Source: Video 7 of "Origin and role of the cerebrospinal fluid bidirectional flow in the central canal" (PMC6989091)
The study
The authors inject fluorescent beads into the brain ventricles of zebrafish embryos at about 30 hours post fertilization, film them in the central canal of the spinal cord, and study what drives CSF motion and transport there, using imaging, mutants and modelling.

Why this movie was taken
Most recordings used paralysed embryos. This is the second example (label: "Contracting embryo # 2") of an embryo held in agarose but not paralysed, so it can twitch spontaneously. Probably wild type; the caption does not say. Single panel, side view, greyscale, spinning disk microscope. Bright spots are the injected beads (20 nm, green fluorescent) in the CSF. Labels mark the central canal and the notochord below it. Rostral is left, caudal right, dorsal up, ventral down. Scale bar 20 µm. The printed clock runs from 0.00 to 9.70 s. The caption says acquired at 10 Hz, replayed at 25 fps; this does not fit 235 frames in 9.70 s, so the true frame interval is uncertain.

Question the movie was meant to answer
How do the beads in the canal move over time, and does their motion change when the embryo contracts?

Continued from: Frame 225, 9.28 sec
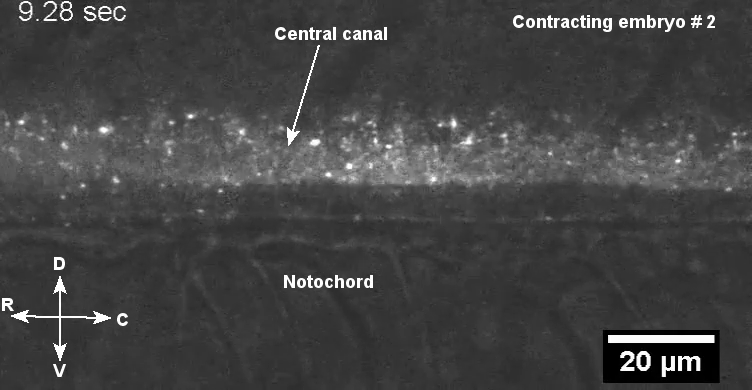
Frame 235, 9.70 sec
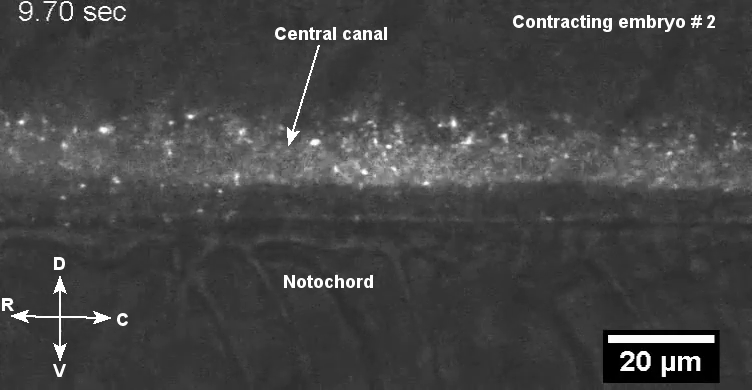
Ciliary transport probably persists to the end of the movie, with opposite directions at different heights. The mid-field cluster followed since 8.65 s advances a further 2.7 µm or so caudally, again near 6 µm/s on the printed clock, almost all of it after 9.40 s, while sinking about 1 µm. Its neighbour closer to the floor stays put until 9.60 s, then probably moves about 1.5 µm caudally as it rises about 1 µm, as if briefly held by wall or cilia. A third cluster sinks onto the floor and ends about 1.4 µm farther rostral, so not every floor bead follows the mean flow; local swirling or a tether is possible. In the caudal third, the cluster that reversed earlier climbs to about 6 µm above the floor and moves about 2 µm more rostrally, in step with the rostral drift around it.

The tissue is still: dorsal beads and notochord-border spots do not measurably move, and no fifth twitch occurs.

Across the movie, four probable twitches swing the tissue and each is followed by a CSF surge relative to the walls, rostral after the first and caudal after the other three. Each surge fades within about half a second over most of the mid-field, and slow circulation takes over.

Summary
CSF fills the central canal. In other work at this age, motile cilia drive it caudally along the floor, with a rostral return flow dorsally (PMC6143598). Here, moving beads lie within about 8-9 µm of the floor; the bright spots above that keep their places and are probably stuck or in tissue. Between twitches, beads near the mid-field floor typically moved caudally at about 6-10 µm/s on the printed clock (2.5-4 at 10 Hz, closer to the 2.8 µm/s of that work). In the caudal third, beads 4-7 µm above the floor drifted rostrally at about 4-8 µm/s during rest (5.8-6.45 and after 8.0 s). One bright cluster ran caudally along the floor, rose, and came back about 5 µm rostrally higher up (6.8-9.7 s). The cilia were not visible.

Four abrupt movements, probably muscle twitches, began near 1.58, 3.5, 4.2 and 6.48 s. Each swung spinal cord and notochord by several micrometres within tenths of a second, turned beads into streaks and shifted the canal through focus. Fast recoil and slow creep returned the tissue almost exactly to its place. As the tissue settled, CSF surged along the canal: rostrally after the first twitch, caudally after the other three, at about 20-70 µm/s on the printed clock. Mid-field surges mostly faded within about half a second, though slower rostral flow lingered caudally after the first.

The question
Largely answered. At rest, beads circulate slowly, caudally below and, in part of the field, rostrally above. Contractions change this. Streaking during the twitch is mostly tissue displacement, because fixed dorsal beads and spots outside the canal streak too. Just afterwards, however, free beads move 7-15 µm in about 0.3 s, while settling tissue creeps about 1 µm or recoils the opposite way (1.7-2.0, 3.8-4.1, 4.3-4.5 and 6.8-7.1 s). Contractions are therefore followed by extra CSF flow and net transport: one cluster travelled about 36 µm caudally between the third and fourth twitches. The study's other contracting embryo also shows abrupt movements followed by bead drift. What reverses the surge, and flow during the twitch itself, remain unknown: muscle is out of view, beads cannot be tracked through the streaks, and the frame interval is uncertain.

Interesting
1. The surges outlast the twitch. Viscosity would stop CSF in so narrow a canal almost at once, so pressure must persist, probably from elastic refilling of squeezed canal or ventricles. The decay is clear; the cause is a guess. Imaging canal width and ventricle size through a twitch would test it.

2. The first surge ran rostrally and the other three caudally. Which side or which trunk level contracts may set the direction. The directions are clear, but four events cannot show a rule. Filming the whole trunk with muscle calcium imaging would help.

3. Recoil shears the cord: ventral tissue often moves farther rostrally and settles later than dorsal tissue (3.85, 4.53, 6.78 s). In other work, CSF-contacting neurons around the canal respond to bending and probably to CSF flow (PMC6143598), so both strain and surge could stimulate them. I am fairly confident of the shear, but its sensory role is a guess. Calcium imaging of these neurons with bead tracking could test it.

